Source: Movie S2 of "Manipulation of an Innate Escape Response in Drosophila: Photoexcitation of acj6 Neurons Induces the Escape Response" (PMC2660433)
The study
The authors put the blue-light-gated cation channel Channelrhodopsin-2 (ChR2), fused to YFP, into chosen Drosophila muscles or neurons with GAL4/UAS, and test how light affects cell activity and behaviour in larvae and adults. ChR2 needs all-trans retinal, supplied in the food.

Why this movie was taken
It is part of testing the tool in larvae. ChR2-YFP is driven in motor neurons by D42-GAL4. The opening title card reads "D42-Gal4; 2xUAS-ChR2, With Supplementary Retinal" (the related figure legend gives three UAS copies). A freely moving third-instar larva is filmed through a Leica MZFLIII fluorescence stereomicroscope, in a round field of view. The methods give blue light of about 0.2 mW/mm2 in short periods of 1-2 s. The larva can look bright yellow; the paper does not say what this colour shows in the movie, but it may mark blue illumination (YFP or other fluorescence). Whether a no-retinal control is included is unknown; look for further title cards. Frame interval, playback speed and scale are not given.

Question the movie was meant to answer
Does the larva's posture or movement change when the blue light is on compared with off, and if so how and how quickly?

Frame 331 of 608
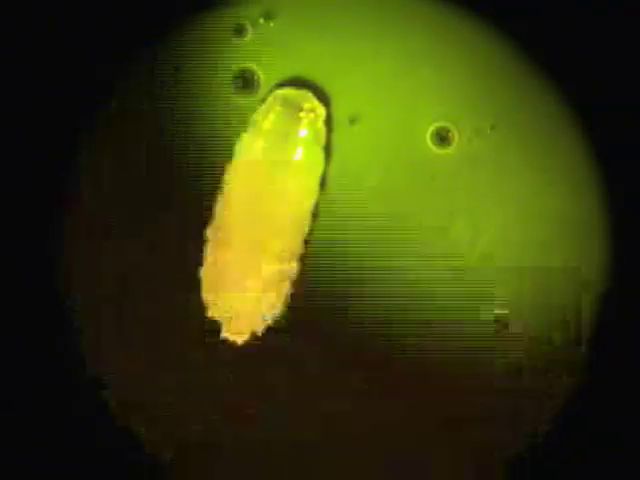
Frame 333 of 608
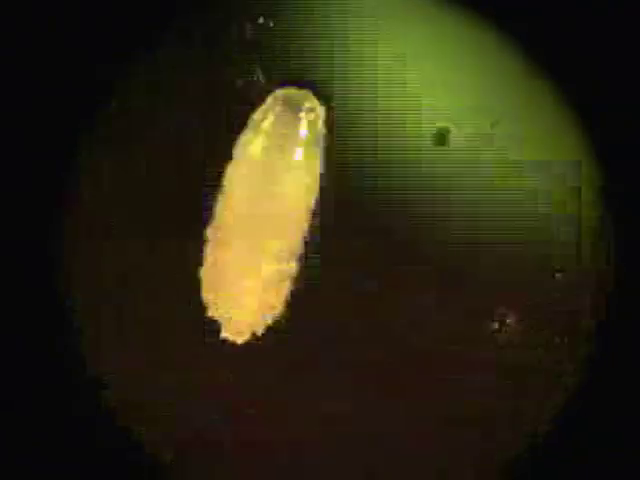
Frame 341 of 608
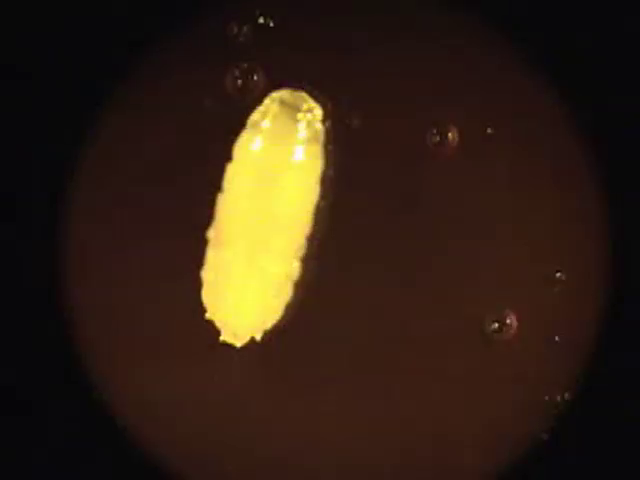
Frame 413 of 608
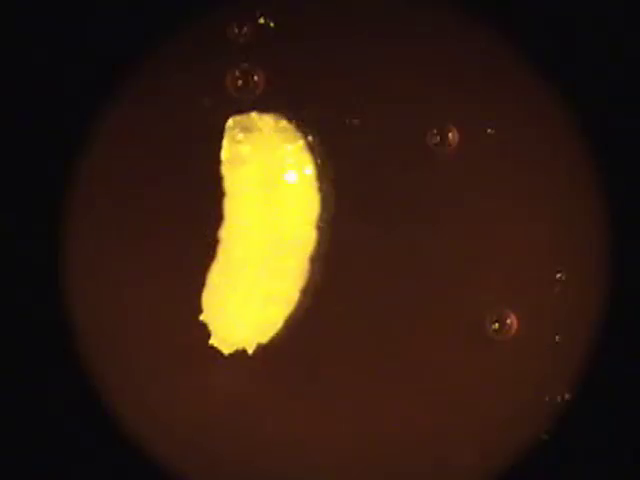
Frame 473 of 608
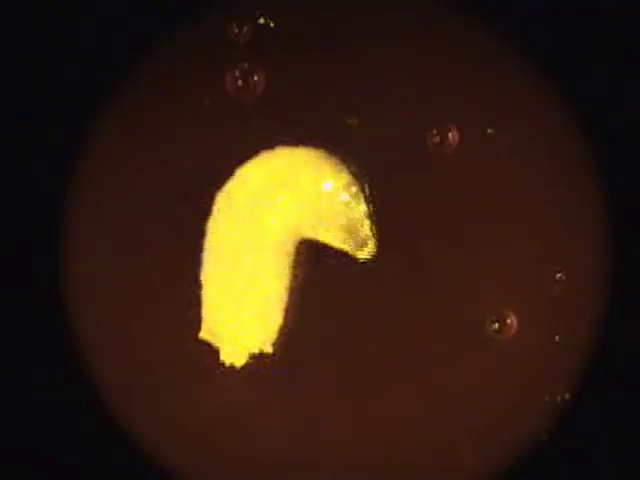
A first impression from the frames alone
Body length is held in the dark, then released abruptly during a head sweep. Seen: the larva stays short and blunt-headed from light-off to about frame 461. By frame 473 the head is a tapered, protruded tip, and it keeps reaching to 494. The long plateau followed by fast extension does not look like gradual passive relaxation. Established: ChR2 closes far faster than this hold, and a hydrostatic body needs pressure to re-extend. Inference: the larva may stay short because no motor programme is extending it, and the sweep supplies the first pressure pulse. Persistent motor firing that stops suddenly would look similar.

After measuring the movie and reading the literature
Larva stays shortened after light-off, then re-extends
In one fly larva and after one blue-light pulse that activated its motor neurons, the body stayed at about three quarters of crawling length for about 130 video frames after the light went off, first nearly still and then bending, before lengthening over about 40 to 100 frames.

The tests that would settle the cause, namely nerve or muscle recording, blocked sweeps, repeated pulses and a no-retinal D42 control, cannot be run on this movie. What follows rests on one larva and one pulse.

A larva with ChR2 in its motor neurons shortens in blue light. After the light goes off it stays short. Crawling length was 353±13 px, 262 px at the end of light, and 266 px at frames 349-389 in the dark. Lengthening starts near frame 460, about 130 frames after light-off and longer than the 86-frame pulse. A midline length, a head-free length and the area agree. Background light is back near its pre-light level. Seconds are unknown because the frame rate is not given.

Two parts of the first description change. The head is not blunt throughout. The release is graded, about 40 frames to 324 px and 80-100 to full length, never faster than crawling movements. My first trace showed a jump, but that was a tracking error.

The hold is not uniform. The larva shifts left soon after light-off, is nearly still at 361-391, then bends strongly left and shortens a further 3-8%, slides its tail back 11-15 px, and swings right. The still phase goes against my active reading and leaves a passive short state possible for that phase. The later shortening goes against a purely passive hold.

The sweep link is weak. One of two bends came with lengthening, the other with shortening. The rightward swing began about 30 frames before length rose.

I favour maintained muscle drive, about 60%. The paper reports spontaneous junction events after 20 Hz and faster trains, lasting up to about 2.7 s in Fig. 2E, though in dissected larvae under brighter light. Larvae with silenced motor neurons go slack. In Movie S1, one of one measurable muscle-ChR2 pulses is followed by lengthening within about 9 frames, but with a different driver and a shallower contraction. After-discharge may merge into ordinary retraction, casting and turning; I cannot separate these. The first reader's passive reading stays at about 25%.

The nearest opened paper, PMC4971487, already shows motor-neuron ChR2 contraction followed by relaxation after light-off within 5 s dark periods. Only the flat hold with its still phase and bends, in one larva, is left as new. It is a detail of a known response, modest in interest and unreplicated.

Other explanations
1. First reader: passively short, no extending programme, sweep supplies the first pressure (about 25%). For: near stillness at 361-391; lengthening begins during the rightward sweep. Against: 1 of 2 bends went with lengthening, the other (left, to 429) with shortening; the rightward swing began about 30 frames before release; the larva moves and shortens in the later hold. The still phase keeps this rival open for that phase. Test needed: larvae whose sweeps are blocked; cannot be run.
2. Motor-neuron silence from sodium-pump after-hyperpolarization (PMC10239822; about 6%). For: lasts tens of seconds in these cells, and could give the still phase. Against: bending begins within 10-20 frames of light-off, and silenced larvae relax.
3. Slow muscle or body-wall relaxation (about 6%). For: contraction is deeper here than in Movie S1. Against: Movie S1 recoil within about 9 frames (1 pulse); plateau then rise.
4. Imaging artefact or leftover blue light (about 3%). Against: midline, head-free length, area and width agree; background near pre-light level.
An ordinary light-offset response is known in controls (faster crawling; PMC3748116), which does not predict a hold. The no-retinal larva in Movie S1 stays long at 353-384 px and keeps advancing through the light, but it carries a muscle driver.

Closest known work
Nearest: PMC4971487 (opened), ChR2(H134R) in larval motor neurons, 5 s on/5 s off: head and tail draw together, then relax to the elongated state after light-off, locked to the 0.1 Hz cycle. Same manipulation and response. Left as new: only the flat hold before recovery and its two bends, in 1 larva; the passages I read do not describe these.
PMC13183466 (opened): contraction and relaxation under 2 s on/1 s off; with 5 s off larvae could crawl away. Probably faster recovery than here if playback is 30 fps.
PMC7189670 (opened): larvae stop in blue light and recover movement afterwards; no body length in the passages read.
PMC3247229 (opened): motor-neuron silencing relaxes the body; rebound contraction at light-off, then crawling resumes.
PMC3156121 (opened): head sweeps by asymmetric anterior contraction, then peristalsis realigns the rear, like the late part here.
PMC3748116 (opened): hunches, head casts, light-offset responses.
PMC10239822 (opened): long after-hyperpolarization.
The 2009 Pulver ChR2 paper was searched for and not found.

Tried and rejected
Automatic farthest-point head detection gave a false step at 483; replaced. Frames 245-251 and 331 dropped because the larva and lit field merge; head-free length at 253-263 is unreliable (outline joins a bubble). Smooth recovery from light-off was fitted and fits badly. 'Blunt until 461' rejected from enlarged frames. My own earlier view that the larva moves throughout the hold was rejected: it is nearly still at 361-391. Leftover blue light checked and found unlikely. Landmarks near the front slipped in a check, so only the rear-end result is used. Frame rate could not be recovered. Movies S3-S5 (adults) not opened.

